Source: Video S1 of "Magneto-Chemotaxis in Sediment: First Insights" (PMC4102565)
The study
The authors keep lake sediment (Lake Chiemsee, southern Germany) in laboratory microcosms and test how wild magnetotactic bacteria living in it use magnetic fields and chemical sensing to navigate. These bacteria carry chains of magnetic crystals that passively align the cell with a field.

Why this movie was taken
It illustrates the hanging drop assay, used throughout to observe and count the bacteria, and the two groups studied, which are told apart only by size and swimming behaviour: Candidatus Magnetobacterium bavaricum (large rods, about 10 µm long) and unspecified magnetotactic cocci (about 1 µm across). Light microscopy of untagged cells, with no fluorescent marker. Single view, in several consecutive parts, at the right edge of a water drop; the third part shows a different region of the edge. Helmholtz coils produce a field in the image plane; the white line inside the circle shows its direction, initially to the right. In the last part the field is reversed twice. Frame interval and scale are not stated.

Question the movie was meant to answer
How do the two types of bacteria look and move near the drop edge in a controlled magnetic field, and how do they respond, if at all, when it is reversed?

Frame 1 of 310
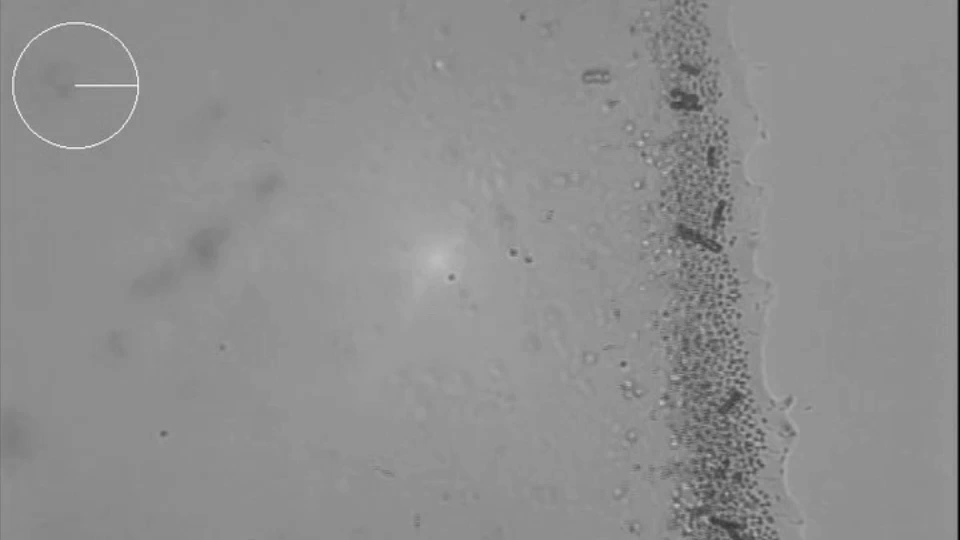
Two kinds of sediment bacteria have collected at the drop margin, where magnetically guided swimming probably brought them until the edge stopped them. In magnetotactic bacteria generally, a chain of magnetic crystals acts as a compass needle: the field turns the cell passively, while flagella supply the thrust. The field therefore sets the swimming axis, but the cell's flagellar motors, tuned by chemical sensing such as oxygen sensing, determine which way it travels along it. Here the field points toward the edge, and a dense band of roughly 1 µm cocci lies just inside it, many cells deep, with only scattered cells farther into the drop. That is the pattern expected of north-seeking cells, although one frame cannot separate magnetic guidance from attraction to the air-water interface.

Among the cocci sit far fewer large rods, fitting *M. bavaricum*, some clumped or touching. One rod still out in open water lies nearly parallel to the field, whereas several in the band are oblique or even crosswise, probably because crowding, contact or their own swimming overcomes the magnetic torque. A few cells are split into comb-like lines by video interlacing, suggesting rapid movement. Reversing the field will test whether magnetic direction keeps both populations here.

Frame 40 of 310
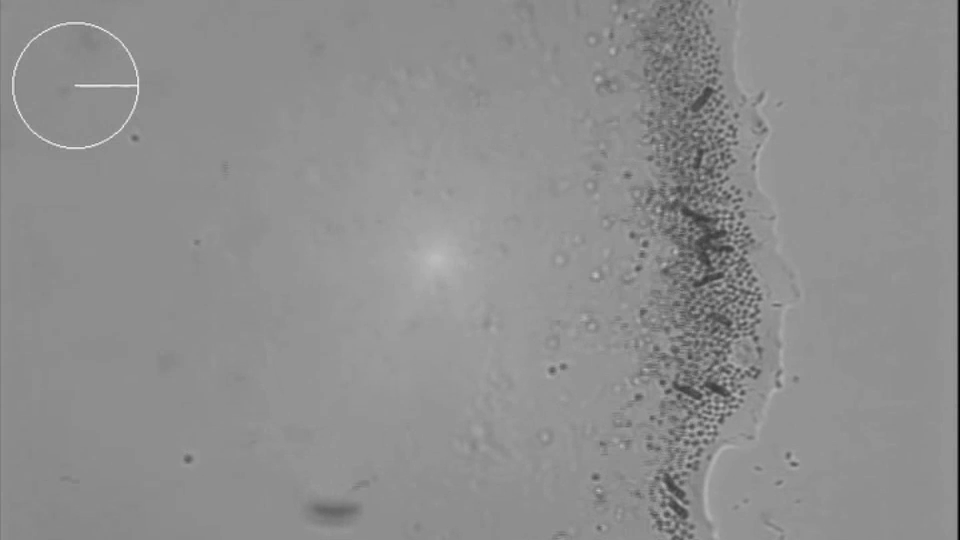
The cocci and rods are holding station at the drop margin rather than dispersing, with the field still pointing toward the edge. The view slid along the edge early in the interval, so the newly visible rods and the altered edge outline are a neighbouring stretch, not a new arrival of cells.

Within this stretch the band has two states. Cocci nearest the edge stay sharp and closely packed, while many on the inner side remain split by interlacing, so they are probably still swimming, jostling against cells already stopped ahead. The crowd ends short of the outermost edge, perhaps because the liquid there thins too much, though oxygen avoidance is possible.

Most *M. bavaricum*-like rods barely move, including a crossed cluster, but one inner rod swings from nearly field-parallel to oblique beside its neighbour. With the field unchanged, its own motility or contact with packed cells probably turned it, which supports the earlier idea that magnetic torque alone does not set orientation in the crowd.

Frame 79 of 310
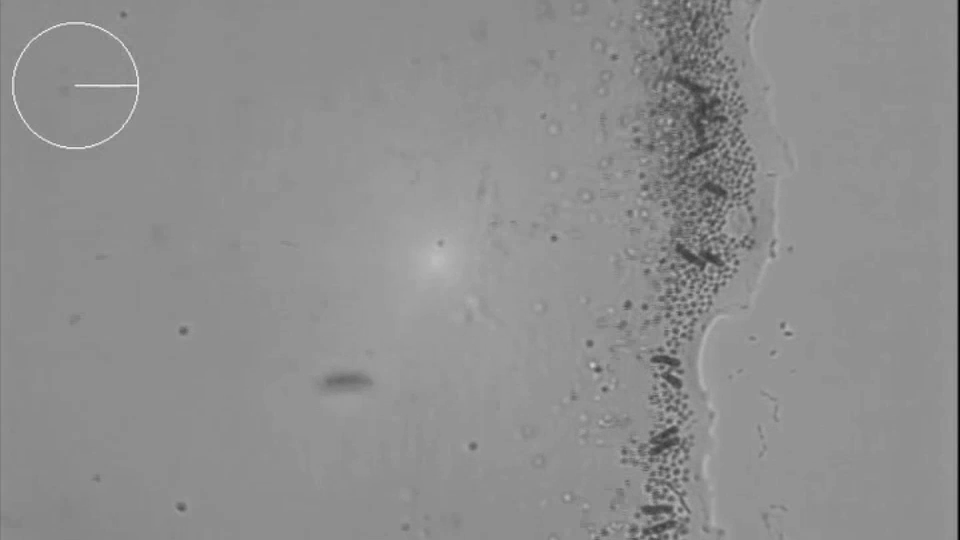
The population is still held at the drop margin under the unchanged field. The view slides rapidly along the edge late in the interval, so the smearing of the whole band there is not a burst of swimming. Before and after it, the crossed rods keep nearly the same arrangement and the outer cocci stay tightly packed, while cocci on the inner flank still look blurred and probably keep jostling.

One *M. bavaricum*-like rod of an oblique pair turns nearly parallel to the field while its neighbour stays tilted. Magnetic torque may have realigned it once packing loosened, though its own swimming or a push could do the same. The newly visible stretch fits a role for crowding only loosely: the coccus layer is thinner and some rods there lie close to the field axis, but others remain oblique.

The blurred rod-like body in open water stays within several degrees of the field axis and creeps toward the edge, by more than a quarter of its length relative to the margin. If it is a cell, its slow, steady approach along the axis fits weak magnetically guided swimming, although drift at its depth is possible.

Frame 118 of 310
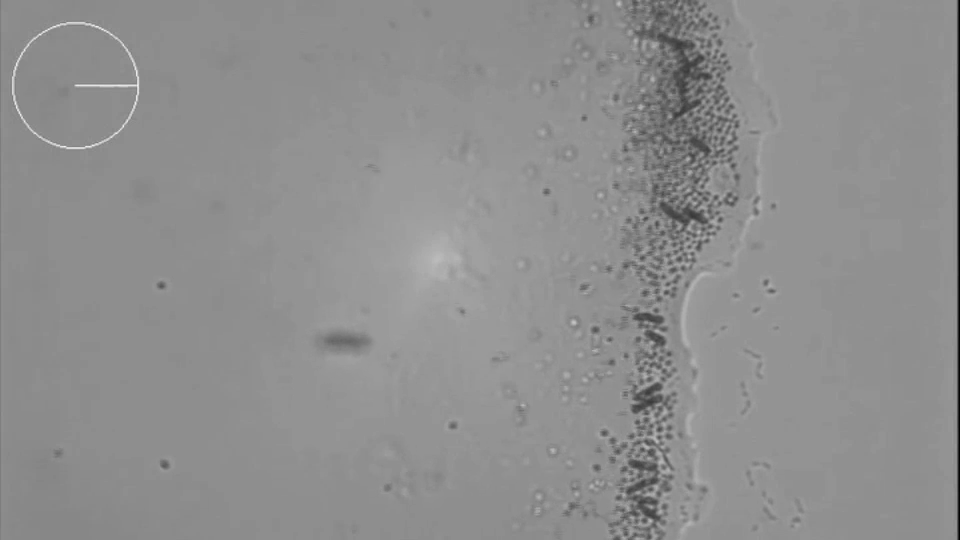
The margin population stays in a standing state under the unchanged field, with cells still moving along its inner flank. The view slid along the edge early in the interval and then nearly stopped. After that the outer cocci stay sharp and hold their places, while individual cocci on the drop side are still split into comb-like lines at changing positions. This strengthens the earlier reading: cells at the rear of the crowd probably keep swimming against neighbours already stopped ahead.

The *M. bavaricum*-like rods in the thin part of the band keep their places and tilts, including the oblique side-by-side pair. Contact or adhesion may be holding them, since there are fewer cocci there to block realignment.

The rod-like body in open water keeps creeping toward the edge at much the same pace, gaining about another quarter of its length. It tilts slightly and then settles nearly parallel to the field again, and nearby particles do not share its advance, so weak field-guided swimming is plausible, though it is too blurred to confirm.

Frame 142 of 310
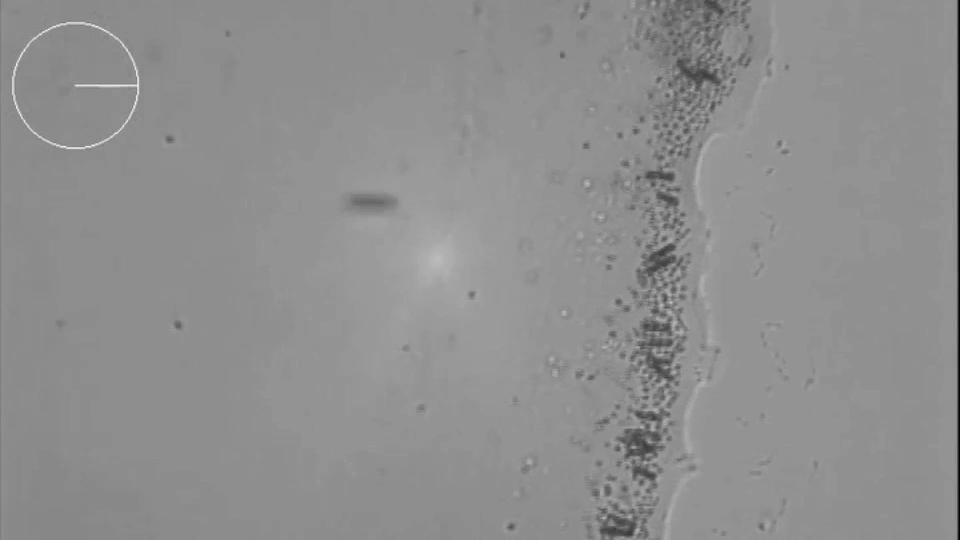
The bacteria remain held at the drop margin under the unchanged field. The view slides along the edge, fastest midway, so the brief smearing of the whole band is not swimming. Once it passes, the same oblique *M. bavaricum*-like pair is still side by side, and its neighbouring rods keep their spacing, supporting lasting contact or adhesion. One rod just beyond the pair appears to swing from oblique toward the field axis, perhaps through magnetic torque, though the residual smear makes this tentative.

The newly visible stretch carries compact groups of rods within a thin coccus layer, so the rods are patchily distributed. The cause could be local trapping by the edge or sticking between cells.

In open water, the blurred rod-like body gains about another quarter of its length toward the edge relative to the margin. It tilts slightly, then returns close to field-parallel. That wobble with slow advance strengthens the case for weak, magnetically guided swimming, although drift still cannot be excluded.

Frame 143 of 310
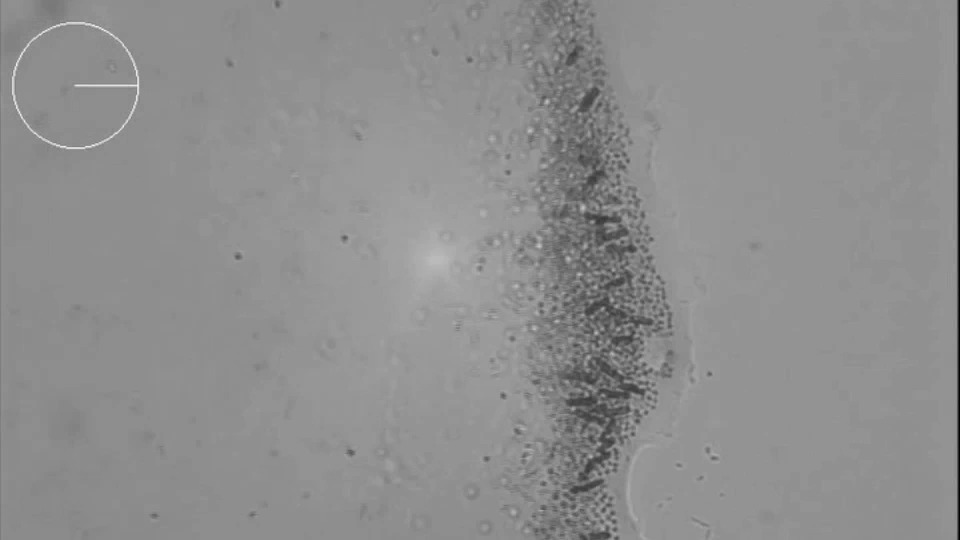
Both populations are still held at the drop margin with the field pointing toward it, and the recording has cut to another moment at the same stretch of edge seen earlier: the rounded body in the bulge, the curved rim below it and the specks outside the drop all recur. Far more *M. bavaricum*-like rods lie here than before, covering roughly twice the area, and the band is somewhat deeper. If this part was filmed later, more cells swam in and were retained between the two recordings, as continued magnetic guidance toward the edge would predict, but their arrival was not filmed.

The outermost cocci form a sharp, apparently single layer, while those behind look blurred or ringed, probably because the drop deepens inward and lets cells stack above and below focus. Many inner cocci are also split into fine lines, again suggesting that cells at the rear keep swimming.

Most rods lie in the middle of the band, with a fringe of cocci between them and the edge. Their thicker bodies may stop sooner in the thinning liquid, though different oxygen preferences could also separate the groups. Some rods lie near the field axis and others steeply across it, so dense packing is compatible with misalignment.

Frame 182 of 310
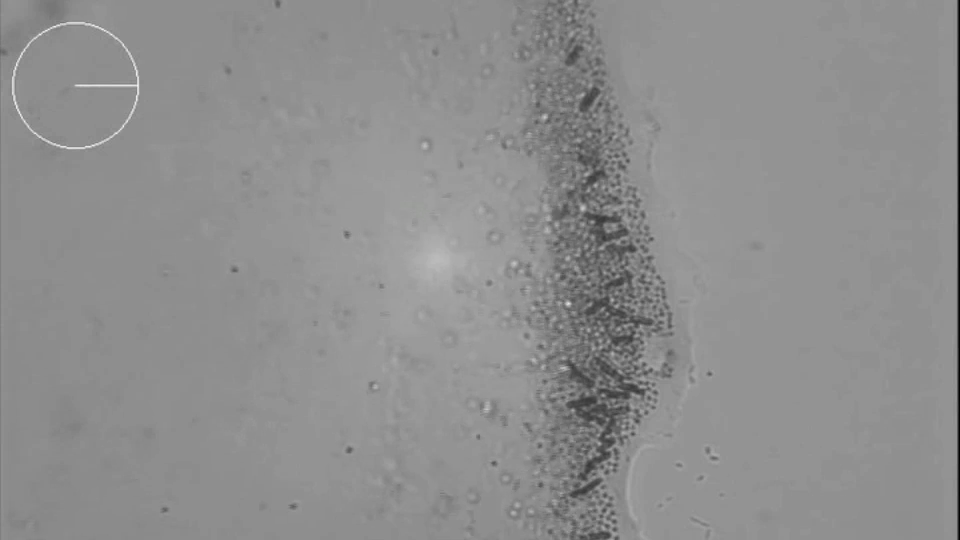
The crowd is at a steady state under the unchanged field, and with the view still, its two zones separate clearly. Outer cocci keep their places almost cell for cell, while ringed and line-split cocci on the inner flank change position from moment to moment. The margin is therefore probably a jam that stops cells at the front, with motile cells still shifting behind it.

Most *M. bavaricum*-like rods also stay fixed, but one at the inner side of the large cluster swings from nearly field-parallel to clearly oblique about midway, then remains there. Being pushed or wedged by neighbours, or its own swimming, probably outweighed the magnetic torque.

A small ringed body starts near the band and moves steadily away from it, obliquely into the drop, while a nearby dark particle barely drifts. Uniform flow is thus unlikely, though depth-dependent flow remains possible. If it is a swimmer, it may be non-magnetic or swimming backward relative to the field direction, so not everything here is driven toward the edge.

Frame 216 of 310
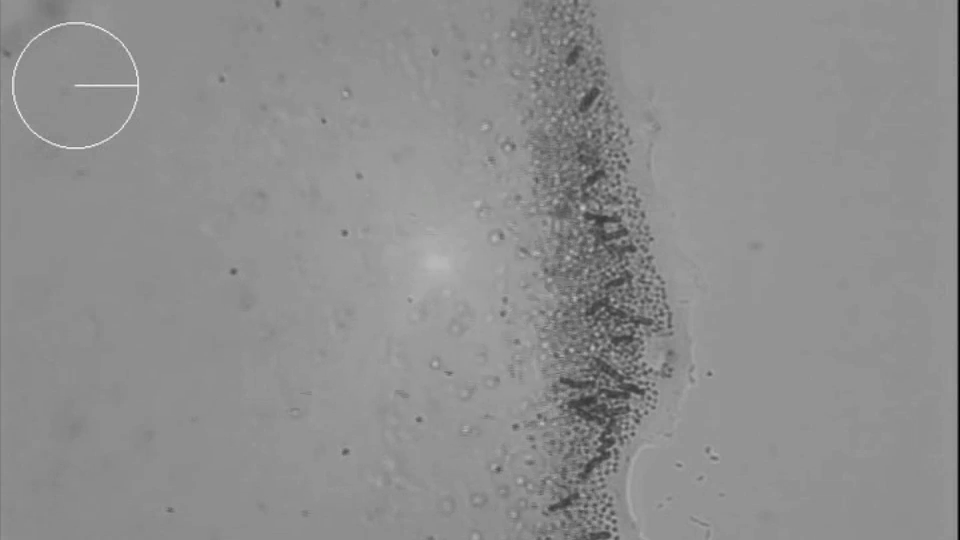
The crowd keeps its standing structure under the unchanged field: the outer cocci hold their places, and cocci on the inner flank still shift and split into lines. What this interval adds is that some *M. bavaricum*-like rods there are not permanently trapped.

The rod that had swung oblique at the inner side of the large cluster returns gradually toward the field axis and ends nearer the drop side, so its misalignment was reversible. Magnetic torque probably realigned it once neighbours gave way, although its own swimming could contribute.

From about a third of the way through, a rod below the cluster backs away from the edge, by most of its own length by the end. Its tilt swings toward the field axis and away again, but it never turns end for end, and nearby rods stay put. That argues against bulk flow and suggests backward swimming. In other hanging-drop work, *M. bavaricum* makes short backward excursions on reaching the edge that appear to be responses to touch, since the drop soon saturates with oxygen (PMC8870540). Contact is thus a likelier trigger than an oxygen gradient, but neither motors nor trigger is visible, and a push from neighbours remains possible.

Farther into the drop, one small dark body moves edgeward along the field axis while another moves away, so small cells probably travel both ways here.

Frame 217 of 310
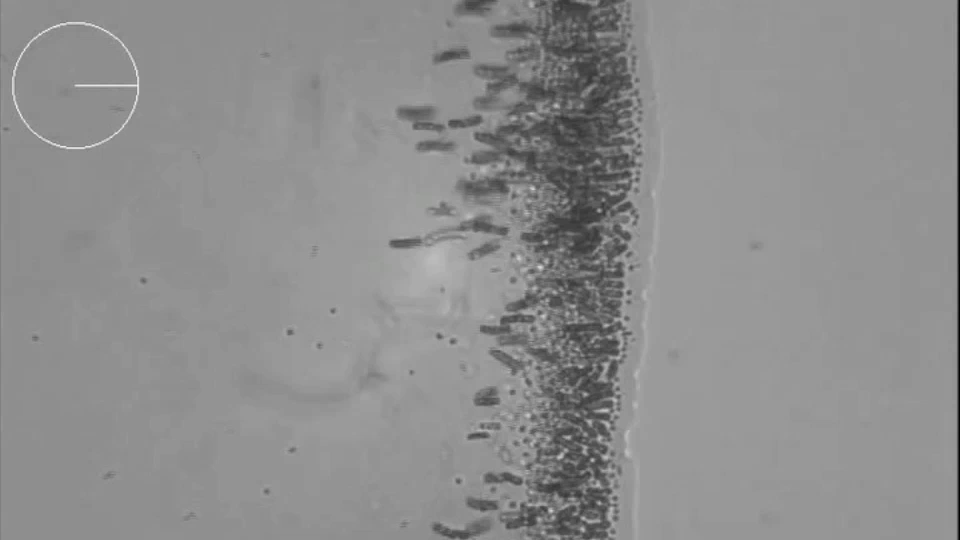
Both populations are still collected at the margin with the field toward it, but the recording has cut to another stretch, so the sudden abundance of *M. bavaricum*-like rods is not an influx. Here rods dominate much of the band, and most of those nearest the edge stand side by side, roughly parallel to the field.

My emphasis on crowding overriding magnetic torque needs softening, because dense packing here coexists with good alignment. Neighbouring rods may steady one another, but the field is also nearly perpendicular to the edge, so packing against that boundary could produce the same order. The rods scattered along the looser inner fringe argue for a magnetic contribution: most also lie near the field axis, although a few are oblique.

A thin fringe of cocci again lies outside the rods. Its recurrence in this rod-rich stretch fits smaller cells reaching farther into thinning liquid, though different oxygen preferences remain possible. Some inner rods are blurred, by depth or movement, so one frame cannot show whether they are arriving, leaving or hovering.

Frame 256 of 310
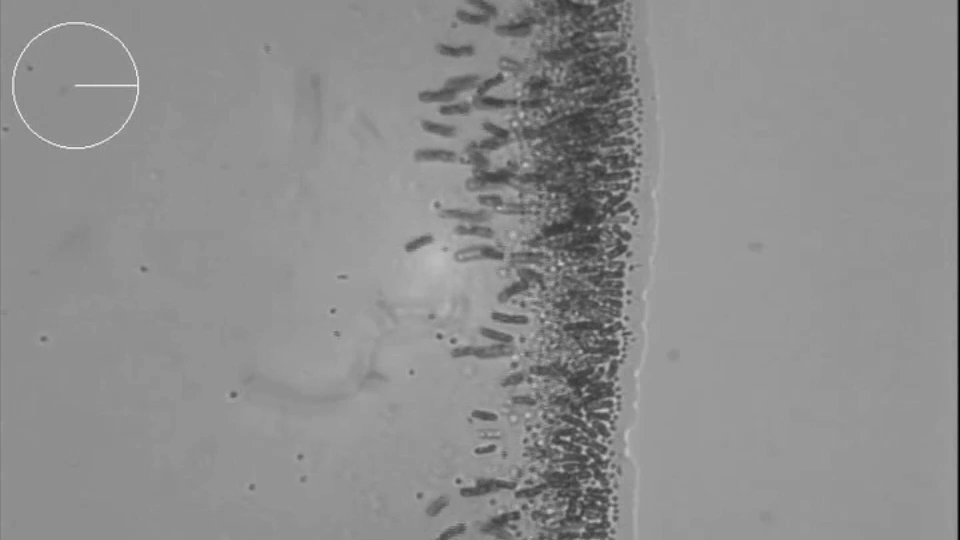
The *M. bavaricum*-like rods on the inner fringe are mostly hovering, which answers the question left open by the single frame. In a still view under the unchanged field, fringe rods tilt, slide past one another and rearrange, while rods packed nearest the edge keep their places.

The foremost rod rocks repeatedly through the field axis, about eight times, by up to 20-30° either side, yet advances toward the edge by less than half its length. Magnetic torque probably keeps pulling it back as thrust or contact tilts it; a helical swimming path could look similar. A pale-centred, curved rod initially touching it bows one way, then the other, then back, as expected of a bent cell rolling about its long axis. It also moves edgeward by about two thirds of its length, mostly midway, opening a gap. With open water around both, crowding alone cannot hold them; weak or frequently reversing thrust probably does.

A much smaller body, about a quarter of a rod's length, leaves the fringe at once and travels straight into the drop along the field axis, covering several rod lengths by the end. Nearby specks stay put, so it is probably swimming, against the direction that brought the crowd here. A second small body moves away obliquely; being off the axis, it may be non-magnetic or carried by flow at another depth.

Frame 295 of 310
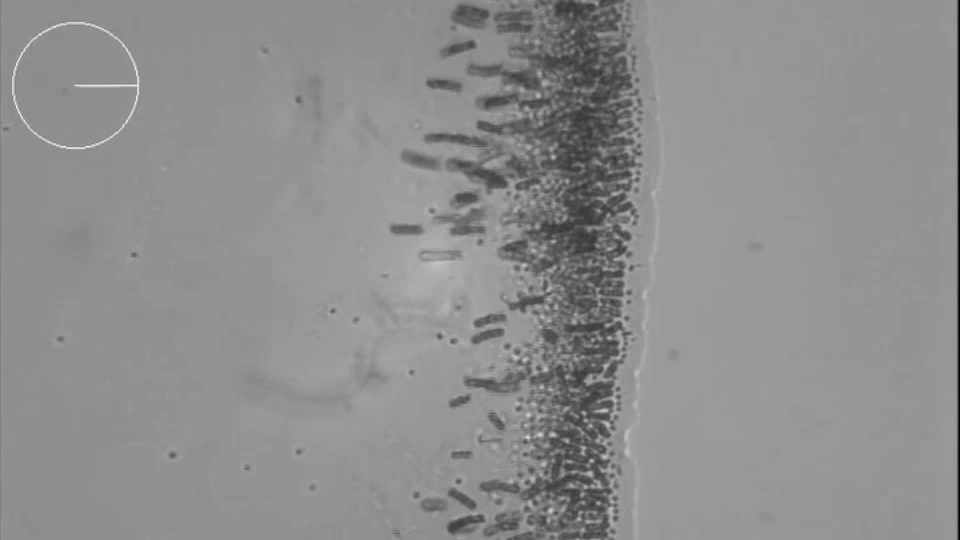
Cells at this edge evidently can undo their own advance. The small body that had left the fringe stops well out in the drop, about six rod lengths from where it was first seen, then returns toward the edge along the same line at nearly the same speed. Its path stays close to the field axis both ways, so the axis acts as a rail and its thrust direction, or a U-turn too quick to see, sets the sense of travel. In other hanging-drop work, magnetotactic cocci shuttle in this 'ping-pong' way at the edge, apparently as a response to touch (PMC8870540). This body could be such a cell, although it looks slightly elongated, and nothing visible explains its turn in open water.

The pale-centred *M. bavaricum*-like rod also reverses. It slides back into the drop by nearly a body length, mostly early in the interval, rocking by up to about 30° without turning end for end, then hovers beside the foremost rod. Its bowing again flips from side to side, which fits continued rolling. The foremost rod ends about a third of its length farther from the edge, so its earlier advance was part of hovering. Uniform flow is unlikely because small bodies nearby stay put.

Another small dark body continues obliquely away from the edge and may be non-magnetic or carried by flow at another depth.

The packed front stays largely fixed, and the indicator shows no field reversal yet.

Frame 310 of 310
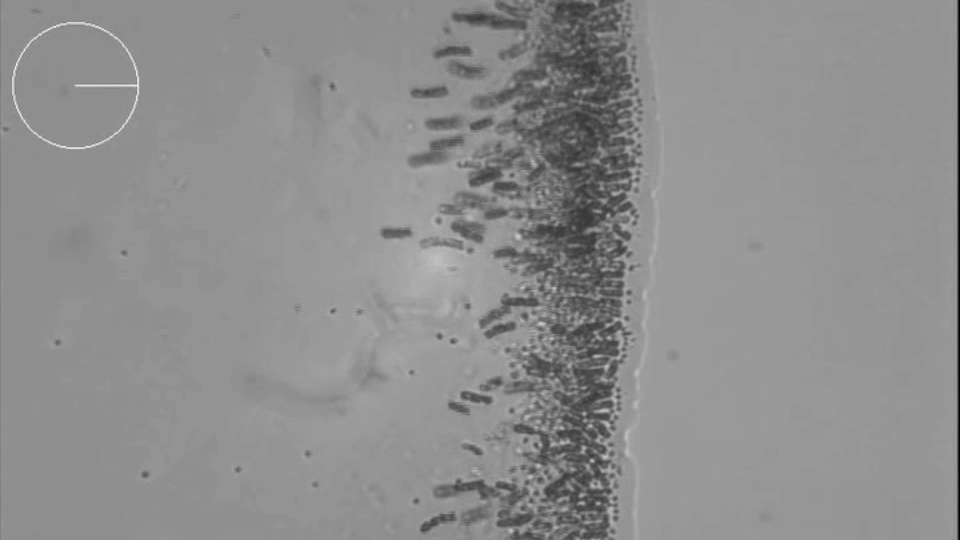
The *M. bavaricum*-like rods on the inner fringe are actively hovering under the unchanged field, each held loosely around the magnetic axis. The foremost rod swings about 25° to one side of the axis, through it to the other side, and back, yet drifts only about a third of its length away from the edge. Another rod farther along the fringe tilts steeply, then returns near-parallel. Repeated return to the axis fits magnetic torque correcting swimming disturbances, although a helical swimming path alone could produce such rocking.

The pale-centred rod stays beside the foremost one and goes from straight to curved. Given its earlier alternate bowing, it is probably a bent cell rolling about its long axis, as flagellar rotation would cause.

The small axial swimmer nears the fringe again, completing most of its out-and-back trip without any change of field. The packed front stays in place, and the other small dark body still travels obliquely away from the edge.

The indicator never turned in this sequence, so it leaves the response to reversal untested: magnetic polarity, sensing of touch or oxygen, and trapping by the edge cannot be separated as causes of the accumulation.

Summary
Magnetotactic bacteria are known to carry crystal chains that passively align them with the field, while flagella supply thrust and sensing probably sets its direction. Throughout frames 1–310 the field points toward the drop edge, and cocci and *M. bavaricum*-like rods stay collected there. They had already gathered by frame 1, so their arrival was not filmed.

In frames 1–142, as the view slides along the edge, cocci dominate. Outer cocci are packed and nearly still, while those on the inner flank keep shifting, and many rods lie oblique. Frames 143–216 show part of the same stretch at another time, with roughly twice the rod area and a deeper band; if filmed later, the crowd had grown. One rod swings oblique (143–182) and later realigns, and another backs away from the edge without turning round (182–216).

Frames 217–310 show a different, rod-rich stretch with mostly field-parallel rods. Fringe rods hover: one advances by about two thirds of its length (217–256), then backs out (256–295), while the foremost rocks around the field axis. A much smaller body swims about six rod lengths into the drop along the field axis and returns (217–310). The accumulation is thus a stalled front with motile cells behind it.

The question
The movie answers this partly. Appearance and behaviour near the edge are clear. Cocci are small and round, form a dense band (frames 1, 118, 182), and make up a thin outermost fringe even where rods dominate (217, 310). Rods are large, patchily distributed and variably aligned among cocci, but mostly field-parallel in the rod-rich stretch, where those on the inner fringe rock, advance and retreat (217–310). A few small bodies swim along the field axis, toward the edge and away from it (194–216; 217–310), but they cannot be identified as cocci with certainty.

The response to reversal is not answered. The indicator points toward the edge in every frame, so the frames cannot show whether either group turns, leaves or ignores a reversed field.

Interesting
1. Cells retreat from the edge under a constant field: two rods without turning round (182–216; 256–295), and a small swimmer that goes out and comes back along one line (217–310). I am confident of the movement, since nearby bodies stay put, but not of its cause. In other hanging-drop work, backward excursions of rods and ping-pong motion of cocci at the edge appear to be responses to touch (PMC8870540). Test: compare reversals at a bare edge, a crowded edge and an inert wall, while holding oxygen constant and then changing it.

2. Cocci repeatedly lie outside the rods (143–310). Smaller cells may fit farther into the thinning liquid, or the groups may prefer different oxygen levels. The layering is clear, its cause uncertain. Test: measure oxygen across the band, and compare flat capillaries of uniform depth, with inert beads of both sizes as controls.

3. The foremost rod repeatedly swings up to 20–30° either side of the field axis (217–310), and its curved neighbour bows alternately to each side, as a rolling bent cell would. Magnetic torque may be correcting swimming disturbances, but a helical path could look the same. I am confident it rocks and unsure why. Test: vary field strength. Tighter swings in stronger fields would support magnetic correction, and immobilised-flagella controls would show whether swimming causes the disturbance.

